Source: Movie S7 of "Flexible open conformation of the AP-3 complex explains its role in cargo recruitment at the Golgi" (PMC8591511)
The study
The authors purify the full-length yeast AP-3 complex, which sorts cargo proteins at the Golgi, examine its structure, and test in cell-free assays how it behaves on membranes and with cargo such as the SNARE protein Vam3.

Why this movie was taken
It follows single molecules on a flat polymer-supported lipid bilayer made from a Golgi-like lipid mix. There are no cells. Imaging is by TIRF microscopy, in one panel. According to the movie legend, blue is AP-3 (GFP on its Apl6 subunit, bound by an anti-GFP nanobody carrying Alexa568) and red is Vam3 labelled with Atto647. White lines mark spots that tracking software scored as co-tracking. Unsure: the main text links this movie to an experiment in which AP-3 alone carried two nanobody dyes (568 and 647), so red might instead be AP-3. Frame interval, duration and scale are not stated for this movie.

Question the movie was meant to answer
How do the red-labelled and blue-labelled molecules move on the membrane over time, and do they move independently or together?

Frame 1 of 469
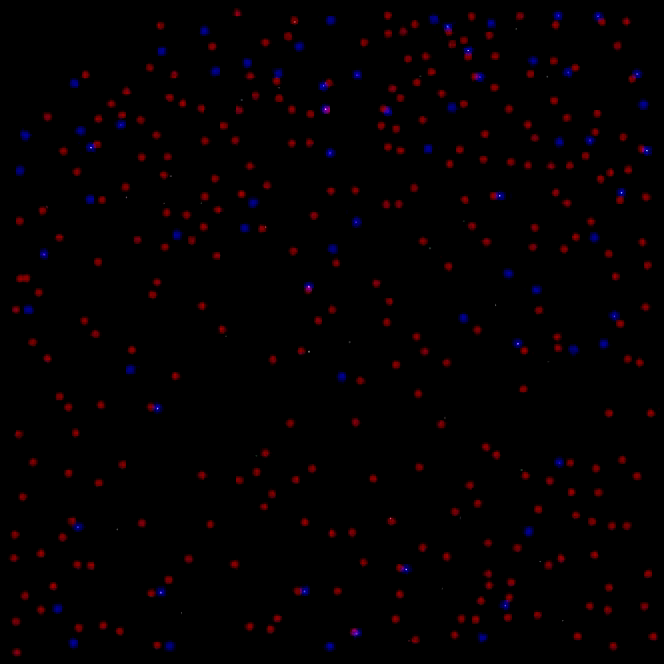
AP-3 is a four-subunit adapter that recognises sorting signals in the cytosolic tails of cargo at the Golgi and directs that cargo to the vacuole. Vam3, a vacuolar SNARE, carries an acidic dileucine signal of this kind. From other work, Arf1-GTP and the lipid PI4P stimulate AP-3 binding, but purified AP-3 is already open and binds cargo-bearing liposomes without either, so cargo matters more for it than for AP-1 (PMC8801477). Here that surface is reduced to a Golgi-like bilayer, on which bound proteins can diffuse in two dimensions. TIRF excites only a thin layer, so a molecule dwelling on the membrane appears as a discrete spot. The test is whether an adapter and its cargo travel as one unit, which persistent co-movement would support better than a single overlap.

At the start, both populations already sit sparsely on the membrane as separate spots, without large clusters or a continuous coat. The 647-labelled molecules, Vam3 by the legend but possibly AP-3, outnumber 568-labelled AP-3 about four to one. Most 647 spots stand alone, while a minority of AP-3 spots have a close 647 neighbour, and a few nearly coincide. Several of these pairs carry the tracking software's marks. Spot size reflects optics and processing, so touching spots need not be touching proteins. One frame cannot separate binding from chance proximity.

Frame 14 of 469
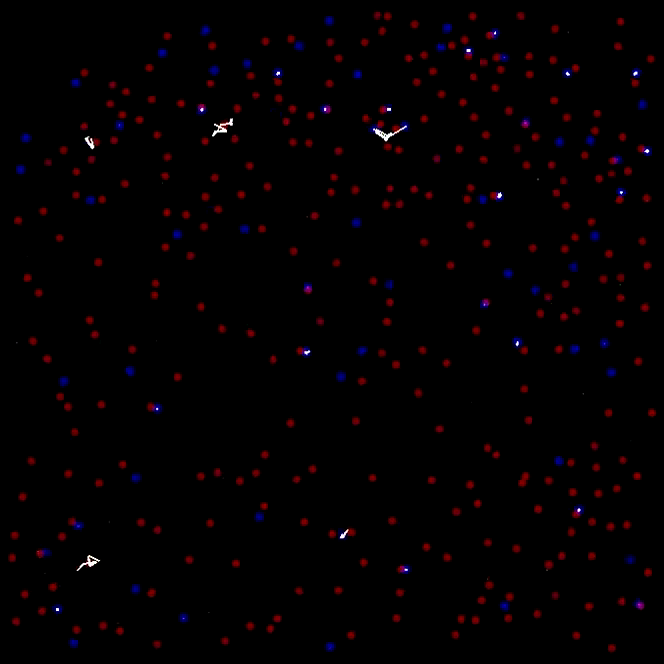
Two kinds of behaviour are separating on this bilayer: most molecules are held in place, while a few co-tracks suggest diffusion. Many AP-3 and 647-labelled spots remain near their starting positions, and most marked pairs yield only compact tracks. Several keep a side-by-side offset whose direction differs from pair to pair, so immobile neighbours could satisfy the tracking test without being bound.

In the upper half and lower left, a few co-tracks lengthen into short paths that turn or double back, as expected for thermal diffusion rather than directed transport. If the linking is correct, shared steps favour a physical complex, probably AP-3 with Vam3. Under the alternative dye scheme it would be two AP-3 complexes joined together, because each AP-3 carries one GFP and so normally one nanobody. But no AP-3 is visible along the upper-left and lower-left paths. The traveller is either too faint or fast to be drawn, or not there. The longest path has crowded neighbours and AP-3 spots at both ends, so mislinking is possible.

Elsewhere AP-3 spots appear and vanish. Binding and release could explain this, as could bleaching, blinking or fast diffusion.

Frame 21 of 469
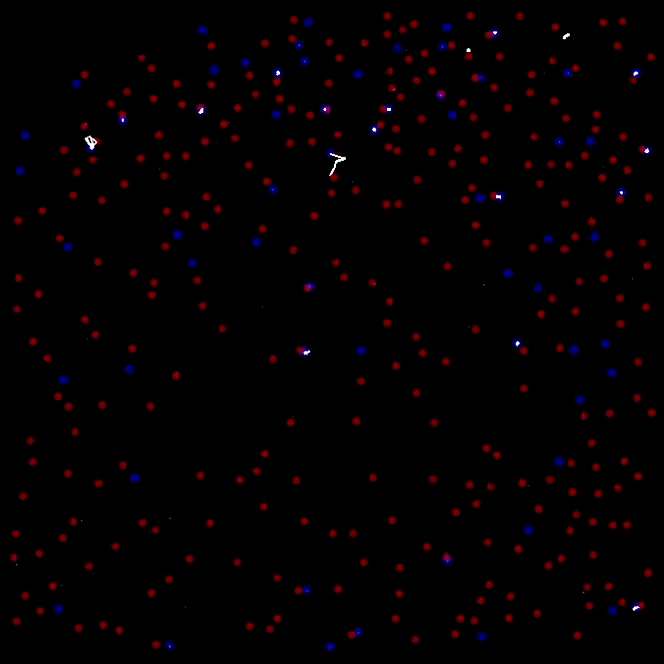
AP-3's association with the membrane is turning over faster than that of its 647-labelled neighbours. In the lower half, AP-3 disappears from several marked pairs while a 647 spot remains close to its original place. If the 647 label is Vam3, its membrane anchor would explain this. AP-3 may be unbinding or diffusing away, though 568 bleaching or blinking would look the same.

The mobile co-tracks are brief. The lower-left path takes one long step, then ends, and both long upper paths are gone. Where the longest path ended, AP-3 remains at one end in a compact new track and is seen again near the other. That strengthens the suspicion that stationary neighbours were mislinked, so this path is weak evidence for a moving complex.

A new path in the upper centre turns sharply, as diffusion would, but it grows for several frames with no AP-3 visible on it. A 647 spot stays at its start, and AP-3 shows at the tip only at the end, where another 647 molecule had already been sitting. That looks more like AP-3 landing beside a held molecule than a pair arriving together, while compact pairs elsewhere persist.

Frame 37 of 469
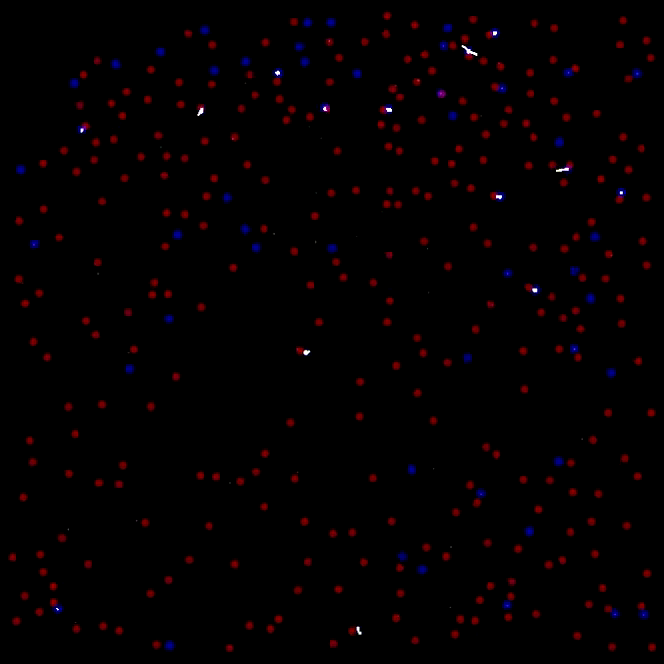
AP-3 shows a few immobile pairings that last, while the mobile co-tracks end within frames and mostly carry no visible AP-3. The turning upper-centre path does not lengthen. Its AP-3 rests at the tip beside the 647 already held there, then vanishes, and the 647 remains. The long-lived pair in the mid-field and one at right-centre also lose AP-3 but keep 647, again suggesting AP-3 release, or bleaching of its dye.

Near the lower right, a co-track appears, turns several times past two 647 molecules that stay put, and ends without AP-3 showing on it. A briefly diffusing complex too faint to draw is possible, but crowded neighbours could mimic it. Near the top, a previously compact co-track draws a short path while its AP-3, after a one-frame absence, is back at the same place beside 647. That pair therefore did not visibly move. A new short path at the right ends at overlapping AP-3 and 647 spots.

Meanwhile, several offset pairs stay fixed, which proximity alone could explain.

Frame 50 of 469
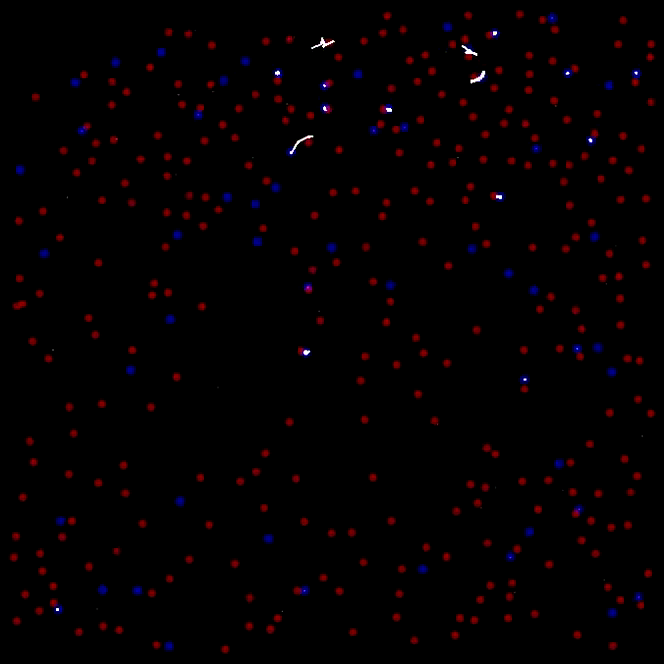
AP-3 keeps meeting 647-labelled molecules for short spells, while a stationary set of pairs persists almost unchanged. The short right-hand path from the last frame grows into a zigzag, as confined diffusion would, then ends. Yet AP-3 shows on it only now and then, and 647 spots hold their places near both ends, so a moving complex is not secure. In the upper centre, a quick curved path appears, but AP-3 flashes over a held 647 midway and then shows at the far end before the path gets there. No AP-3 is visible at the moving tip. Separate AP-3 landings strung together fit this at least as well as one molecule hopping, and neither 647 beside the path moves.

Beside a long-resident 647 spot above this path, AP-3 newly appears and stays, probably captured from solution or by lateral diffusion. At right-centre, the 647 spot vanishes first and AP-3 remains, so the AP-3-first losses I stressed earlier are not universal. One upper-left track ends although both spots remain, showing that a lost mark need not mean dissociation.

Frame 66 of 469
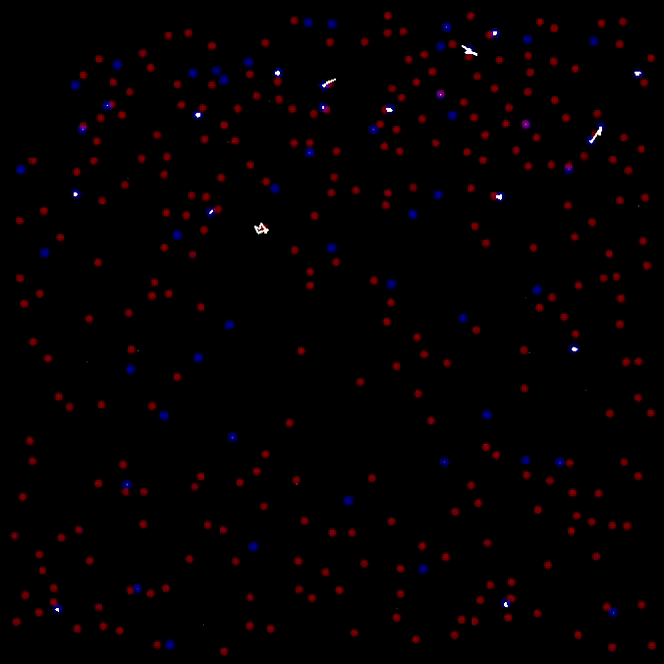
AP-3 is mostly landing on and leaving fixed places beside held 647-labelled molecules, and no new path shows it carrying one. In the upper right, a nearly straight path joins two AP-3 positions on either side of a 647 neighbour that stays put. Both AP-3 molecules are present before the path is drawn, so two were almost certainly linked. A new folded path left of centre wraps around an existing 647 with no AP-3 on it, so it does not show AP-3 probing that partner.

AP-3 is lost from the long-lived mid-field pair, then from one at lower right-centre, while 647 remains: the familiar release-or-bleaching pattern.

Closer pairing also appears. AP-3 shows up almost exactly over two resident 647 spots in the upper right, intermittently at one, consistent with rebinding, blinking or spectral bleed-through. At the upper left, AP-3 lands over a 647 molecule that has been flickering on and off, overlaps it for several frames, then stays when the 647 is no longer seen. That AP-3 may have its own hold on the membrane there, unless the 647 is only dark.

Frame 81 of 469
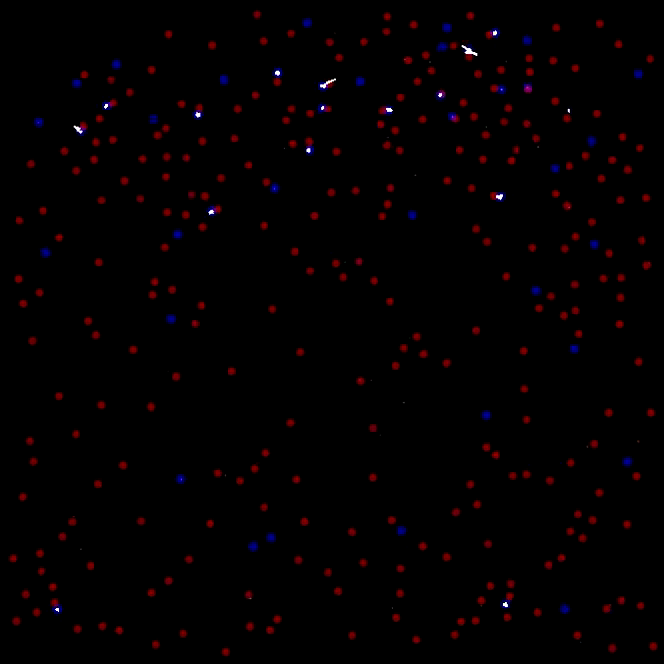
AP-3 is now held at some sites while 647-labelled molecules come and go, so anchored 647 visited by mobile AP-3 was too one-sided a picture. At right-centre, a long-resident AP-3 gains a close 647 neighbour, then loses it without moving. Near the right edge, a marked AP-3 also outlasts its 647 partner. AP-3 could be held by lipids, another unlabelled protein or a membrane defect; 647 may be diffusing, or blinking.

The straight upper-right path supports a linking error: of the two AP-3 spots at its ends, the upper one disappears first, the mark ends some frames later, and the lower AP-3 is still where it was. The 647 between them also stays, apart from dropping out of the last frame.

Of the two overlapping upper-right pairs, one persists as a compact co-track, consistent with stable binding, while the other loses AP-3 but keeps 647. Nearby, another AP-3 briefly pairs with 647, then vanishes. Many compact pairs endure, but no co-track shows clear shared long-range movement.

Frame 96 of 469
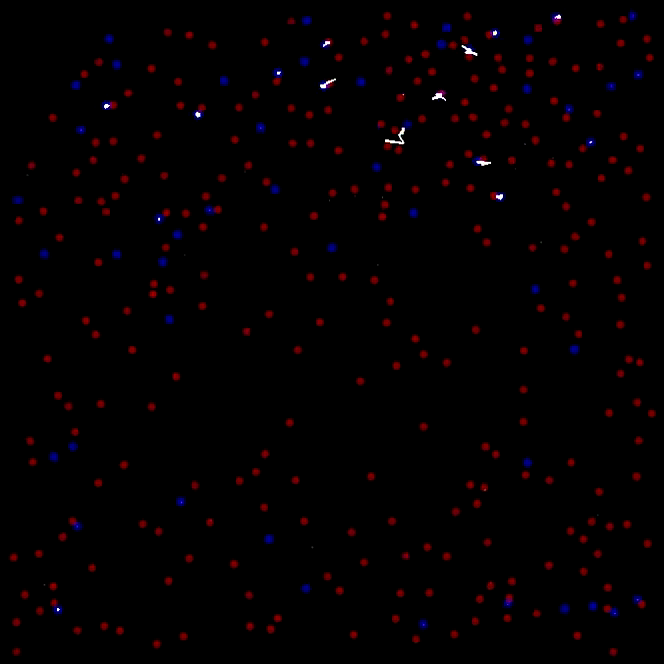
AP-3 is landing and staying among anchored 647-labelled molecules, and the new paths do not show a pair moving. Of the two overlapping upper-right pairs I described earlier, the one that stayed compact now has short lines drawn outward and back. Its 647 holds still throughout, AP-3 is missing for several of those frames, and then it is back over the same 647. This is a lasting or repeatedly renewed contact, with AP-3 blinking or rebinding, rather than a complex seen to wander.

The two other new paths are no better. In the upper centre, a zigzag grows between 647 molecules that hold their places with no AP-3 at its tip. Further right, AP-3 appears beside a resident 647 just after a path is drawn there, and rests.

Turnover goes both ways. AP-3 leaves two upper-centre pairs while 647 stays, whereas at the upper left AP-3 outlasts its 647 neighbour. At the lower right, AP-3 disappears and then reappears beside the same 647, suggesting rebinding or blinking. New compact pairs form near the top, so encounters continue.

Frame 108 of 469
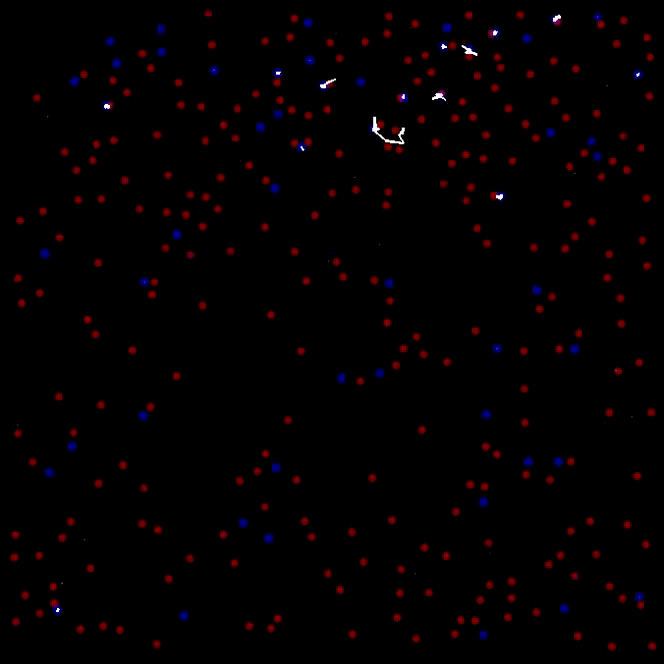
AP-3 seems to make its longest excursion for several intervals, but the molecules themselves stay put. The upper-centre path sweeps around a group of 647-labelled molecules in a few quick steps, yet no AP-3 is visible along the way. The AP-3 at its far end was already resting there before the path arrived, and a second AP-3 is seen near its start. The surrounding 647 spots hold their places. Two held AP-3 molecules joined by the tracking explain this better than one AP-3 diffusing and being recaptured, though a traveller too faint or fast to draw cannot be excluded.

AP-3 also settles at two places. It lands over a resident 647 molecule right of the upper centre, where it had not been seen before, and stays. Another AP-3 lodges between two fixed 647 neighbours and becomes a lasting mark.

Meanwhile AP-3 disappears from three marked pairs, including the one beside the short resting path, and 647 remains at each. The steadiest overlapping pair in the upper right persists in place.

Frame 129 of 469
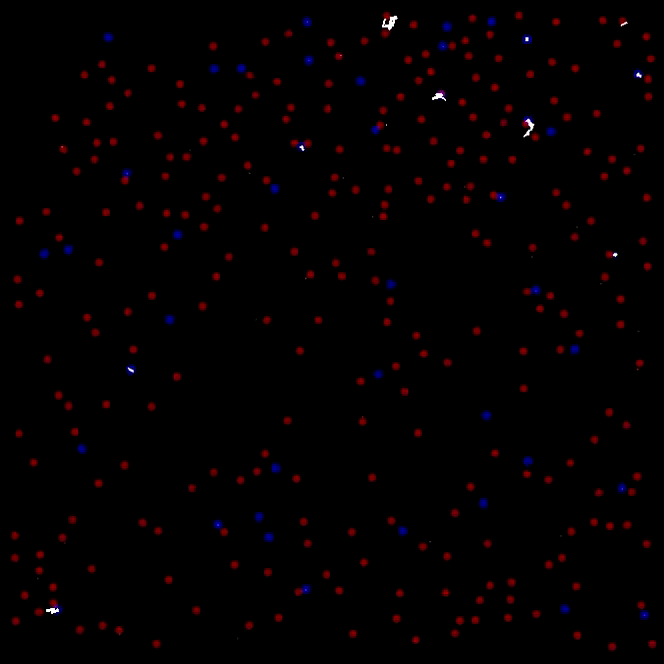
AP-3 is binding beside 647-labelled molecules that mostly hold still, and none of the new paths carries a clear moving partner. In the upper right, a path climbs between two resident 647 molecules with no AP-3 on it at first; AP-3 then appears beside the upper one and stays. Capture from solution would look like this, as would arrival by a diffusing molecule too faint to draw. Near the top, a new path folds back on itself around 647 spots that stay put, again without visible AP-3. At the lower left, AP-3 drops out briefly and returns to the same place while a line is drawn to one side.

At the sweep around the 647 group, AP-3 shows at both ends at the same time, and when the right-hand one disappears the path ends. This confirms that two molecules were linked.

The AP-3 that had settled over a resident 647 also disappears, leaving 647 behind, whether by release or bleaching. The other overlapping pair persists without wandering, still the best candidate for stable binding. At right-centre, a mark ends although both molecules remain side by side.

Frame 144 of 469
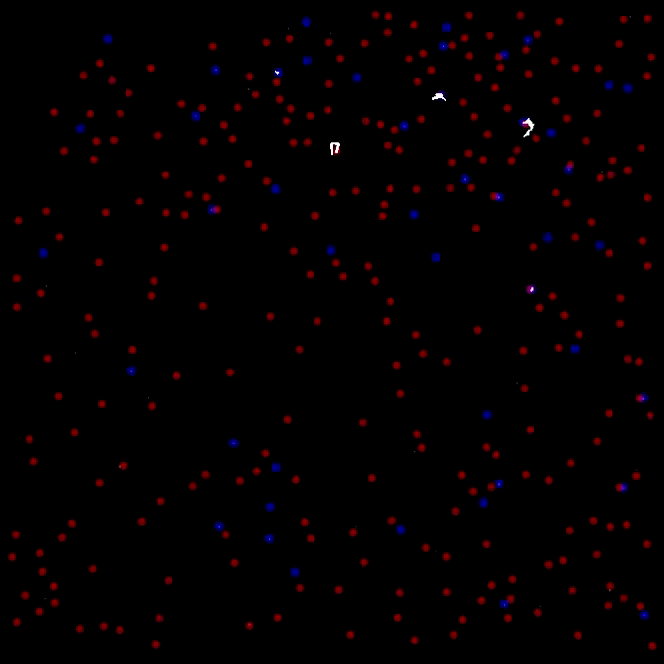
AP-3 and the 647-labelled molecules occupy the same sites intermittently, and one right-centre site shows this best. There, a side-by-side pair disappears, AP-3 shows alone, then 647 alone, and finally both overlap as a compact co-track. Such separate returns argue for rebinding at a favoured patch or tethered partner, rather than continuous residence of one complex, unless both dyes blink.

In the upper right, the climbing path stops growing while AP-3 stays almost on the upper 647 molecule, so the contact lasts even though its arrival was not seen as a journey. The older overlapping pair also persists without wandering.

Most other marks end. In the upper centre, a short path bends and stops, and AP-3 disappears from its start and shows beside a 647 further right, where it stays. This could be a hop or a new arrival. A sudden hooked path nearby encircles a 647 molecule with no visible AP-3, so shared movement remains unproven.

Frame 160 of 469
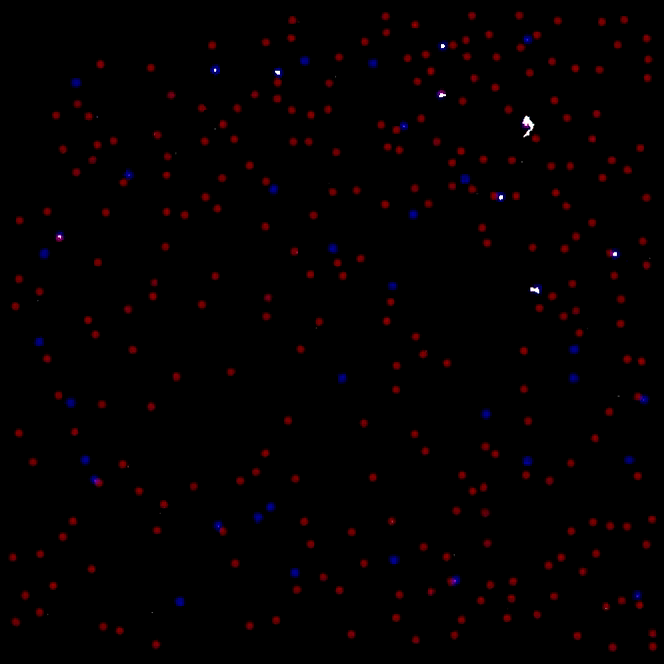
AP-3 is settling beside 647-labelled molecules more than it is travelling with them. Two side-by-side pairs in the upper half persist as compact tracks. Farther right, AP-3 newly lodges beside a resident 647 and stays, consistent with capture from solution or lateral diffusion. AP-3 has also just appeared over a long-resident 647 at the far left, though one sighting cannot show binding. Losses continue: AP-3 disappears from several other pairs while 647 remains, by release or bleaching.

At the right-centre site of intermittent encounters, the 647 vanishes and AP-3 outlasts it. AP-3 then shifts by less than its own spot width and wobbles there, with no 647 at hand, so it is held by the membrane patch itself or by something unlabelled.

In the upper right, the path only thickens around the same 647, suggesting confined wobble. The hooked upper-centre path branches repeatedly and ends while its 647 remains in place, which weakens it further as evidence for a moving complex.

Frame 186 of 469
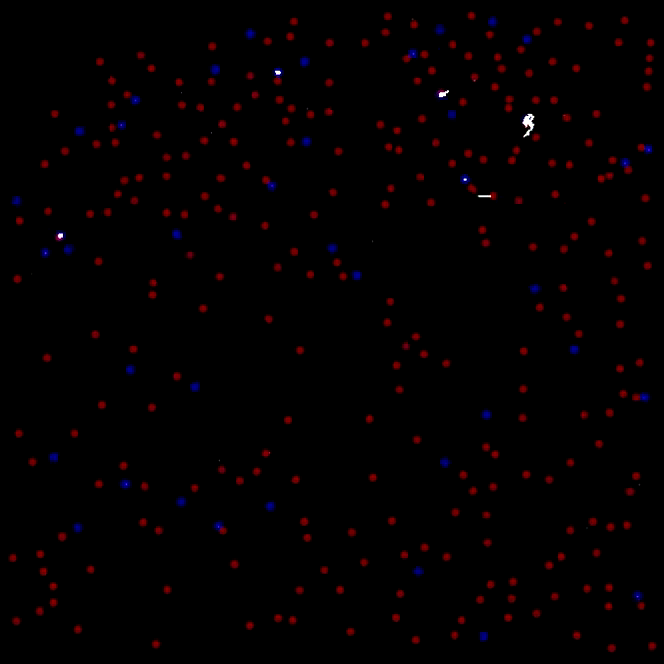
AP-3 is sorting into a few lasting encounters with 647-labelled molecules and many brief ones. The far-left overlap I called a single sighting keeps both labels as a compact co-track throughout, so stable binding or a shared trap becomes more plausible, though bleed-through is not excluded. The older overlapping pair in the upper right also persists; its mark gains a small spur while AP-3 is out of sight, but both labels then coincide where they were. The nearby thickened path still only wobbles around its 647.

Other contacts end. Farther right, the AP-3 I said had lodged and stayed soon disappears while its 647 remains. A long compact pair in the upper right also loses AP-3, leaving a straight mark with no visible carrier. At right-centre, AP-3 disappears and returns to the same position without a close 647, which favours a local membrane trap or blinking over cargo recapture.

A left-edge path lengthens quickly and ends with no visible AP-3 on it, so it is no evidence for shared travel.

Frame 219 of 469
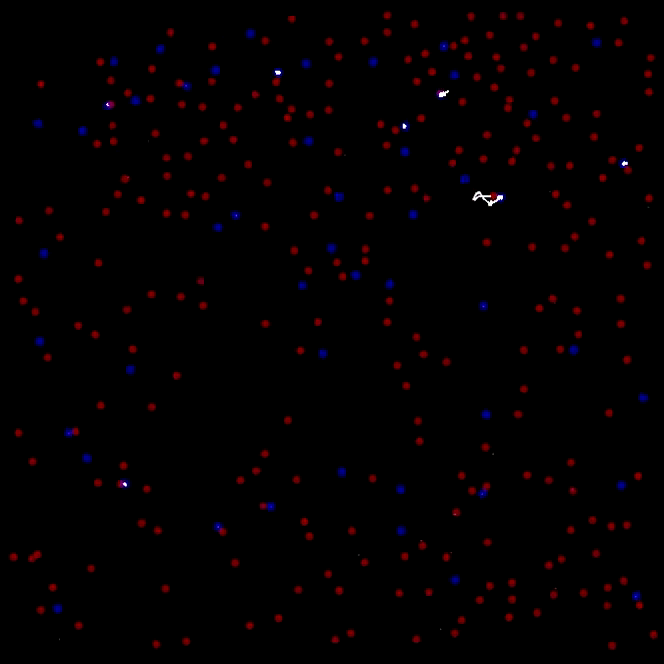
AP-3 is rebinding at, or blinking from, the place it has long held in the upper right while its 647-labelled neighbour stays put. The straight mark I said had no visible carrier hooks away to the far side of the 647, crosses back and ends at the original AP-3 position. During that loop AP-3 is absent or shows at its old place, never at the moving tip, and for the rest of the interval it sits there again. A second AP-3 too mobile to be drawn might have made the loop. The visible AP-3 did not travel, and neither did the 647.

Two lasting contacts end. At the far left, AP-3 drops out as its mark takes a short step, returns over the same 647, then is lost while 647 remains, so that hold was reversible or its dye blinked or bleached. The thickened upper-right track ends with AP-3 still visible, a little apart from its 647.

At the lower left, a 647 molecule instead joins a resident AP-3 and forms a lasting compact co-track. New side-by-side pairs also settle in the upper half, while brief overlaps at two resident 647 spots quickly lose AP-3. The older overlapping pair persists without wandering.

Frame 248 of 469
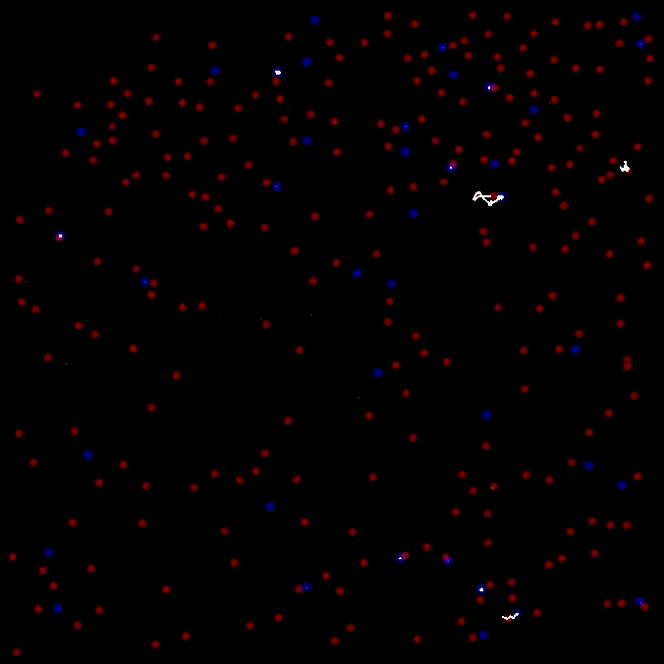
AP-3 is revisiting some held 647-labelled molecules. At the far left, AP-3 overlaps a 647 spot for several frames, disappears, and returns as a marked pair while 647 holds its place. That would fit reversible docking at a tethered partner, though 568 blinking would look the same. AP-3 also lands on a resident 647 above the hooked path. Left of the mid-field, AP-3 lodges near another group and stays even when one 647 neighbour briefly vanishes, so that molecule is probably not its only anchor.

Several holds prove finite. The older overlapping upper-right pair, my best candidate for stable binding, appears to lose AP-3 and leave 647. The lower-left pair I called lasting soon ends, and both labels are gone.

At the lower right, a short new path winds around a 647 spot before any AP-3 is visible, and AP-3 then shows at its tip and stays. This looks like AP-3 landing beside a held neighbour, or mislinking, rather than shared travel. At the right edge, a track is drawn around a resident 647 with AP-3 visible only now and then. AP-3 at the end of the hooked path keeps its site.

